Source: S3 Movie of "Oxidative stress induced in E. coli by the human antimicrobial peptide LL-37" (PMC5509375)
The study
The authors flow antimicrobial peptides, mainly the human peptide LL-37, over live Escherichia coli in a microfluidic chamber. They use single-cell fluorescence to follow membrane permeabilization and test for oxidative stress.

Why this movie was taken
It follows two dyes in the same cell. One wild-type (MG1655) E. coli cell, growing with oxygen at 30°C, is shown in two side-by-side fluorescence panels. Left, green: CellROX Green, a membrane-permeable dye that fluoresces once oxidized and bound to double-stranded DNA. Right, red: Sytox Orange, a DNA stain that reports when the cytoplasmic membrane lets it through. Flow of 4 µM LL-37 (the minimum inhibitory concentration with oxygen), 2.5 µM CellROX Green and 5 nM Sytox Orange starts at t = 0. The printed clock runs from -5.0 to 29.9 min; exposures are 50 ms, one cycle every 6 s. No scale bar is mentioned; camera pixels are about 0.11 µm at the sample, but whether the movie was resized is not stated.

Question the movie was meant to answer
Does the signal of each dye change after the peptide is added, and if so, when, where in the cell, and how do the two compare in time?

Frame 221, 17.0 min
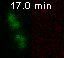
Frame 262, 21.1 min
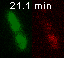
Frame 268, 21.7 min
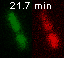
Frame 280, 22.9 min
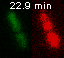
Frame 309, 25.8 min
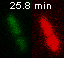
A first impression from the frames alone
One-sided breach: Sytox fills one nucleoid and takes almost five minutes to work through the sister. Sytox marks one nucleoid at 20.9 to 21.1 min, then the sister's midcell-facing lobe, then its outer lobe; only the far tip is below saturation at 25.8 min. A free small dye should cross a cell this size in seconds (established knowledge). A local, lasting entry site with DNA capturing scarce dye is the simplest inference. The breached half was not the brighter half in CellROX, so the oxidation signal did not predict the rupture site.

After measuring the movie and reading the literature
Leak dye enters one half first
In one E. coli cell attacked by the peptide LL-37, a DNA dye that marks inner-membrane leakage appeared in one half first and became detectable along the other half within about half a minute, not five; why is untested.

The order the reader described is real in this one cell; the five-minute duration is not, and the mechanism is untested. Sytox Orange appears in the lower half at frames 259-260 (20.8-20.9 min), at midcell at 260, in the sister's inner lobe at 261, its outer lobe at 263 and its tip at 264. The same rule produced no false onsets in 100 earlier frames. Detection therefore crosses the sister in about half a minute. Brightening then continues everywhere. 'Almost five minutes' is time to a display ceiling, measured across a roughly 2.5-pixel jump of the cell; total red is nearly level by frame 290.

What does the gradient mean? While clipping is negligible, sister over first half rises from 0.24 to 0.48 (frames 260-264), with no step at midcell. Uniform simultaneous entry fails. Entry over the first half plus slow spread fits best (effective diffusion ~0.03 µm²/s, much slower than a free small dye), which DNA capture would explain. But permeability graded along the cell, with no dye transport, fits almost equally, and a single point of entry fits worse. Local onset is therefore supported; a lasting single hole and capture by DNA are inferences. The decisive tests, dye dose and labelled peptide in the same cell, cannot be run here.

Does it repeat? One-half-first order is 1 of 3 Sytox movies. S1 and S5 are also uneven at first, but start mid-cell, evening out in 12-24 s and about 40 s.

I withdraw one lead. The first-breached half seemed to lose CellROX earlier. It was dimmer beforehand (0.75-0.80), and clipping of the brighter half makes the dimmer one appear to fall first even with equal decay. S2, which looked like a repeat, was similarly uneven before its fall. What remains is a modest net difference, 0.77 to 0.58, without reliable timing. Nor can one cell say whether oxidation predicts the breach site.

The paper shows an uneven Sytox snapshot of this cell and plots its total (Fig 4A), a mid-cell-first Sytox image (Fig 1A) and septal entry of labelled LL-37 (Fig 4B). I found no passage on half-to-half order. The nearest physical parallel opened is Sytox Green entering mammalian cells at one pore. I recall, but have not opened, localized cecropin A entry in E. coli. This is a modest new case of a known kind.

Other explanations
1. The breach itself spreads, admitting dye locally behind it: ~30%, cannot be excluded. For: labelled LL-37 spreads from the septum. Against: that took 5-10 min, in the periplasm and with another dose.
2. Two separate breaches: ~10%. Against: monotone onset series, no midcell step.
3. Closed septum, two compartments breached separately: ~5%. Against: smooth profile and midcell signal at frame 260; blur (~0.3 µm) could hide a thin barrier.
4. Display artefact: ~5% for the order, as onset precedes heavy clipping and comes almost 3 min before the jump. It explains most of the 'five minutes'.
5. DNA content alone: disfavoured; the sister/first-half ratio changes with time and the sister has MORE CellROX signal.
6. 'Oxidation did not predict the site': one cell, one binary outcome, no inference. The dimmer half opening is seen; any link is untested.

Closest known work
PMC5509375 (source, opened in passages): nearest. Same peptide, lab and movie; septal LL-37 entry and spread, mid-cell-first Sytox in Fig 1A. Left over: one-half-first order and its timing in one cell.
PMC5574961 (opened in passages): mammalian cells; Sytox Green enters at one ultrasound pore, spreads in ~50 s, then the nucleus lights from the pore side over minutes. Same physical behaviour, other system.
PMC6338858 (opened in passages): same LL-37 and Sytox Orange doses; DNA motion freezes within 1 min of entry. No half-to-half order in the passages read.
Leads from memory, not opened, not returned by searches: the same lab's 2013 cecropin A report of localized E. coli permeabilization and the 2011 LL-37 single-cell study. If recalled correctly, localized entry is already established.

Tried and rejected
Went against my own first reading: that the first-breached half loses CellROX earlier, with S2 as repeat. In S2 the dimmer half was already 0.72-0.84 of the other before clipping and returns to 0.59-0.76 after, so most of the difference existed beforehand; the call then stopped on an error, after those numbers printed. The equal-decay simulation reproduces the early apparent lag. Claim withdrawn.
Also: uniform entry rejected, point entry worse, transport against spreading breach undecided. Duplicate frames none. Stage jump as cause of the order rejected. Final filling unmeasurable because of clipping.

